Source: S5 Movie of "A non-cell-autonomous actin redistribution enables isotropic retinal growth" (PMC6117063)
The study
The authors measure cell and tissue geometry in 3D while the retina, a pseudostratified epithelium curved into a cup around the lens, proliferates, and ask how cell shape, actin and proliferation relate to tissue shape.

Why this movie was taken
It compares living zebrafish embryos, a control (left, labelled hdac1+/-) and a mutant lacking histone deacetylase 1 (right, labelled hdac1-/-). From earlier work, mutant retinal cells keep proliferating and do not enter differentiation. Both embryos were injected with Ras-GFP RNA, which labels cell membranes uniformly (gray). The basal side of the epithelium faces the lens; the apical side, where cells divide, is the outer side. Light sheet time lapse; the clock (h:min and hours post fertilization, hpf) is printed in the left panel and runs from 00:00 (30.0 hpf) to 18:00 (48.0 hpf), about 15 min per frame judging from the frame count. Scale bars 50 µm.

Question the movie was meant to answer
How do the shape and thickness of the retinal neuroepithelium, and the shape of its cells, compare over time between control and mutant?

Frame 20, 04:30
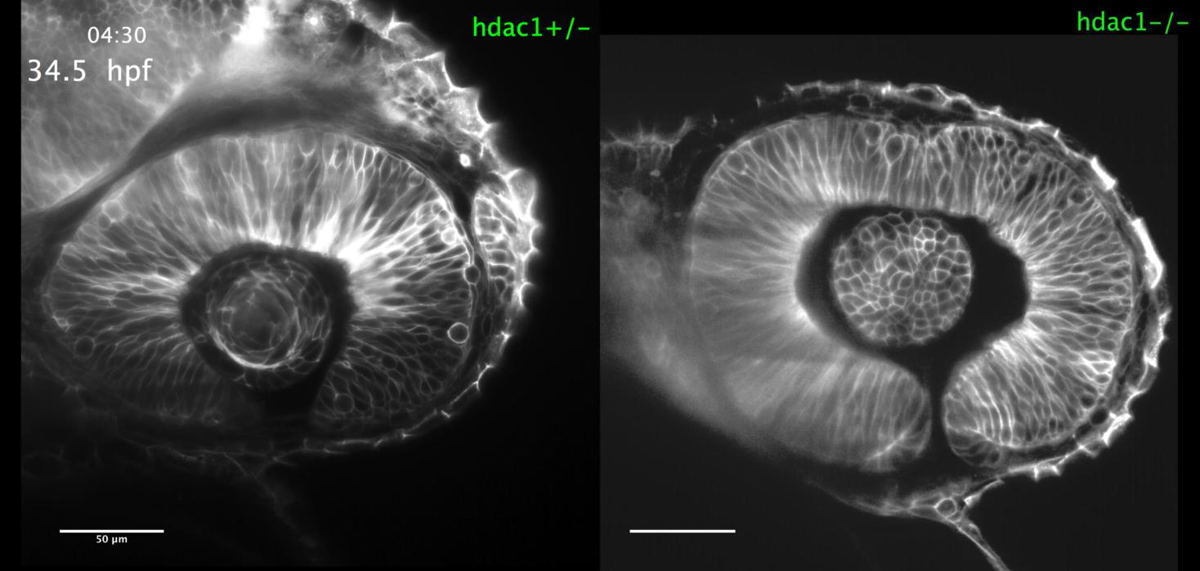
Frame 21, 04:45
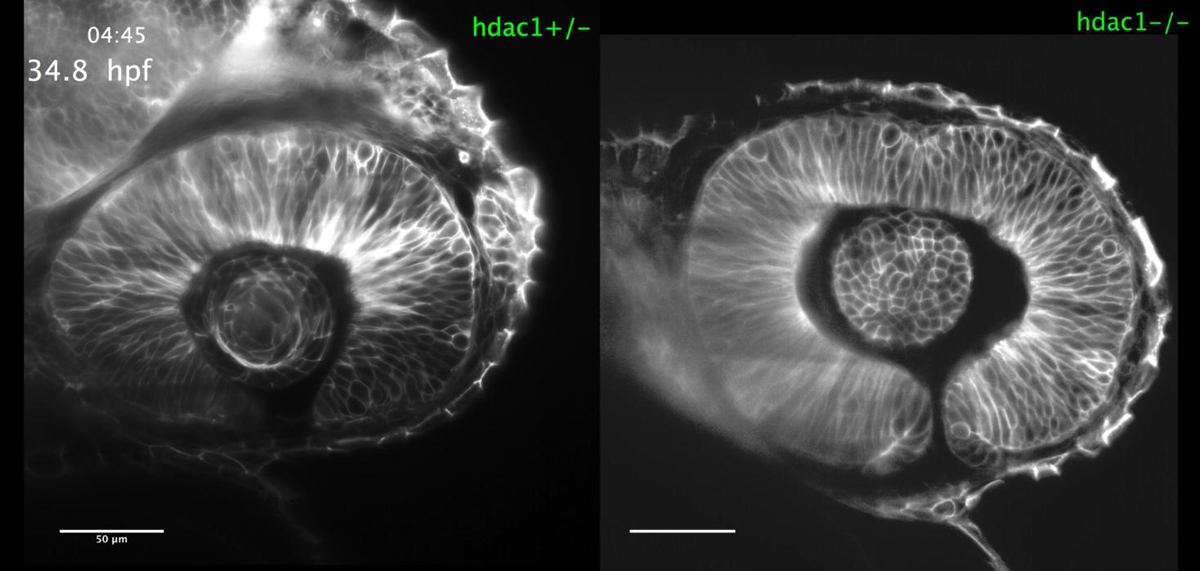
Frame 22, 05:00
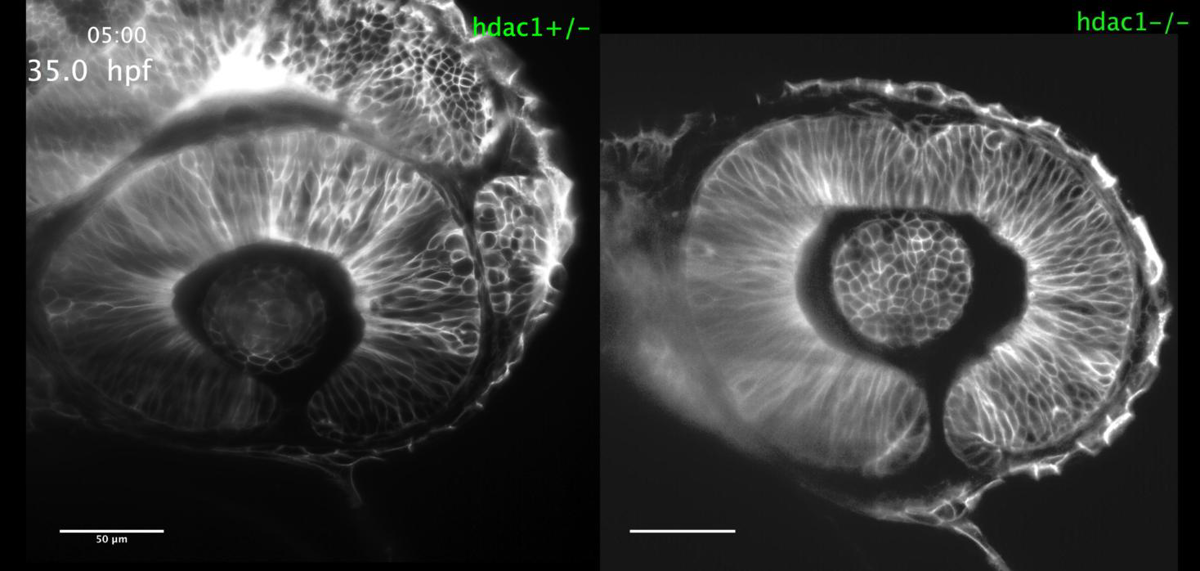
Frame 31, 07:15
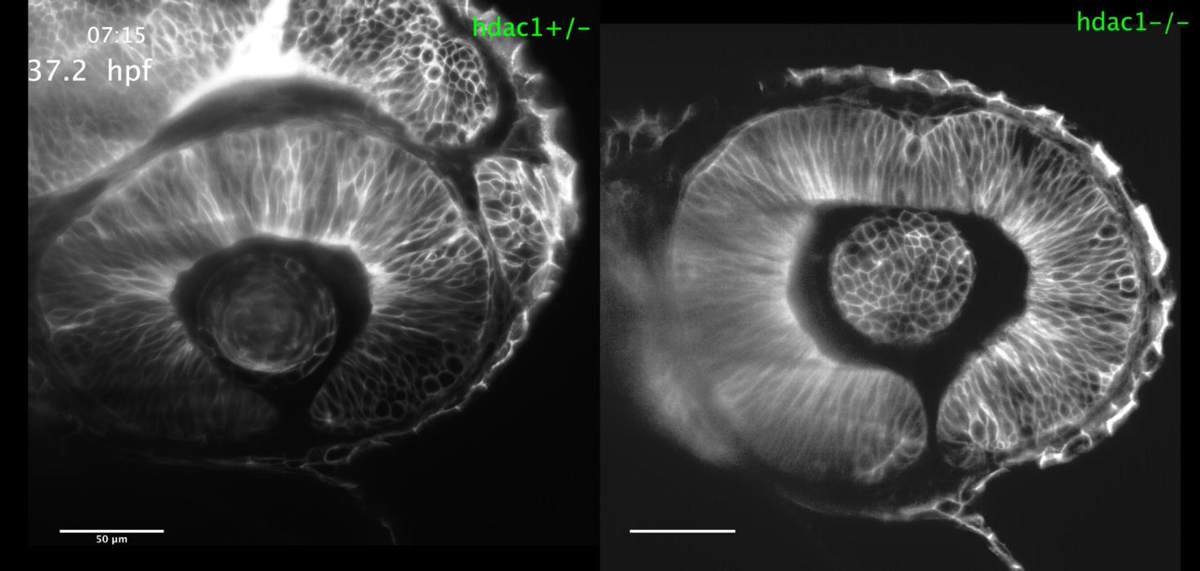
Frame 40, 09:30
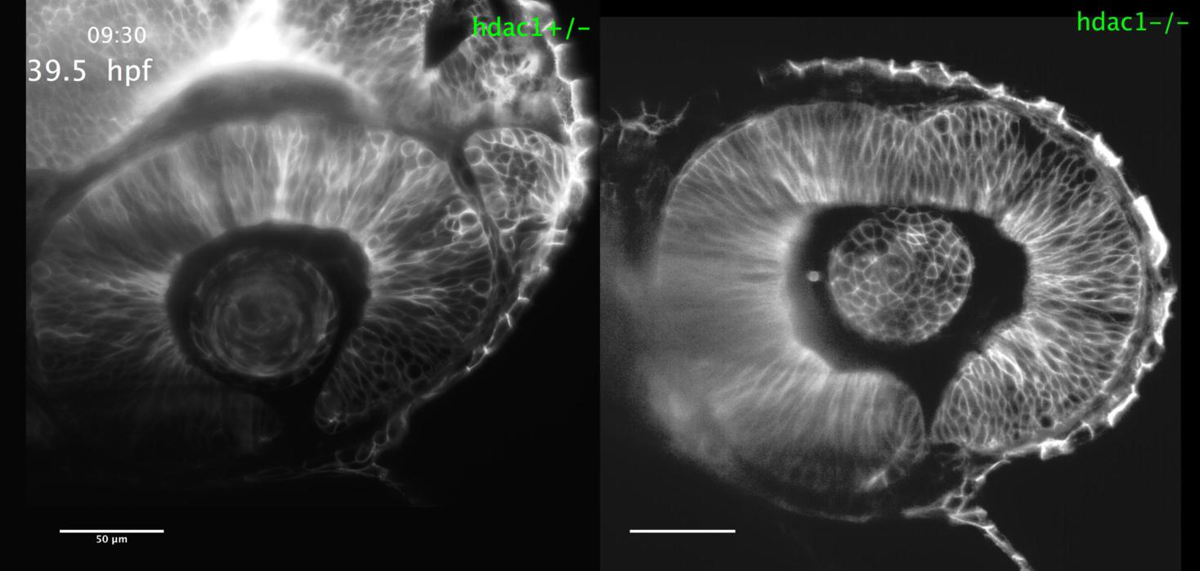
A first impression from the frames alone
Mutant lens fails to keep pace with the retina and an empty basal space widens around it. Seen: the mutant lens section does not enlarge while the cavity around it grows, and it ends as a small mass in a broad dark space. The control lens section enlarges and fills more of its cup. The control gap is also wide dorsally around frames 22–60, so a gap alone is not mutant-specific. Inference: lens growth is impaired, or retinal surface expansion and fluid accumulation pull the basal surface away. Losing lens contact could itself alter retinal shape, which would confound a purely retinal explanation.

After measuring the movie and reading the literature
Mutant lens section stalls while eye cavity widens
In one zebrafish embryo lacking Hdac1 the lens section stays the same size while the space around it widens, but the space is clearly larger than the control's late in the film only after the picture jumps to another plane, and the paper's own diagrams already draw this widening.

The tests that would decide this, lens and cavity volumes in 3D and lens exchange or removal, cannot be run on a single plane of one mutant and one control. One measurement also goes against the finding. At frames 47-53, before the mutant panel's late jumps, the two eyes are nearly identical: lens 3663 against 3694 µm2, gap 3356 against 3233 µm2. Up to then the gap had grown 1.8-fold in both.

What does hold in this mutant is that its lens section stays flat, 3464 to 3663 µm2, while the outline of the retina's inner face grows by 32%. The control lens section grows throughout, from 2523 to 3694 to 5037 µm2. In the middle of the movie the mutant outline is larger than the control's. The striking end picture, a small lens in a broad dark space, appears after view changes at frames 54 and 59 (correlations 0.795 and 0.625; visible). At 59 the lens section drops by a fifth and the outline rises by a quarter in one step. That lens did not shrink.

The wild-type S7 movie shows a widening cavity around a lens that grows and then levels off. A gap alone is therefore not a mutant trait, as the first reader said.

The control lens builds concentric shells while the mutant lens looks polygonal, with a final alignment index of 0.77 against about 0.11. Polygonal lenses also appear in morphant, TSA and 60 hpf mutant pictures. Against a fixed defect, a 70 hpf mutant lens has rings, a 42 hpf one looks arced where it can be seen, and plane alone can give a polygonal view. A delay is possible, not shown.

The best-supported cause of the wide cavity is the authors' own: cells divide without lengthening, so the sheet expands. The one pictured mutant with blocked proliferation lacks the wide cavity. Lens contact as the cause is weakly supported, because control retinas thicken despite a gap. Fluid pressure is untested.

The finding is in the source paper as drawings: Fig 6F'', tied to this movie, and Fig 8. Among eight comparable pictured Hdac1-deficient eyes, six show a clear gap and two do not. The passages I read do not discuss the mutant lens. The papers I could open did not report a lens delay, and the two earlier mutant papers were not read. What is left is a caution that lens size should be measured, from one embryo.

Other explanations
1. Plane change or drift makes the mutant-specific part. For: jumps at 54 and 59 precede the whole late excess, and eyes match at 47-53. Against: mutant outline larger than control at 16-34; fixed eyes with wide gaps. About 60% for most of the late difference in this movie; about 15% as the whole account.
2. Lens failure or lost lens contact shapes the retina. For: actin change is non-cell-autonomous and ECM dependent, and whole-embryo mutants have a mutant lens. Against: control retina thickens with a gap round its lens; HU/A mutant keeps lateral actin without a wide gap (1 eye). Never tested; about 10%.
3. Fluid accumulation pushes the retina out. No data for or against; about 15% as driver.
4. General delay of the mutant. For: late rings at 70 hpf. Against: mutant lens section is larger than the control's at 31-32 hpf. About 25% as contributor.

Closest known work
Nearest opened: PMC6117063 (the source): same widening cavity and unchanged lens drawn in Figs 6F'' and 8. Left over: only the flat lens area and the polygonal lens pattern, in 1 embryo and one plane.
PMC10565572 (opened by keyword): hdac1 mutants and valproic acid give coloboma and eye defects; passages returned have no lens growth result.
PMC3032698 (opened by keyword): Hdac1-deficient transcriptome; no match for lens or crystallin.
PMC4763017 (opened by keyword): TSA/valproic acid in zebrafish; lens or eye only in references.
PMC8553407 (abstract only): hdac1 mutant cells in wild-type eyes; retina, not lens.
PMC6413905 (abstract only): cloche mutant, small eye and lens with interrupted lens cell differentiation.
Refs 31 and 32 of the source (earlier hdac1 retina papers) were not read and may describe the lens.

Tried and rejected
First tracer returned nothing; rewritten. It cut through inner rings of the control lens; a minimum-radius prior helped late frames but not about 12-40, so those values are not used. Apparent shrinkage of the mutant lens at 59 rejected as a plane change. My earlier statement that outline growth of +56% and a share of 0.44 came from uninterrupted frames was wrong: frames 54-58 follow a jump at 54; the figures are now +32% and 0.52 at 47-53. S6 rejected as comparison (drug effect). Mouse HDAC1/2 lens search gave nothing relevant.

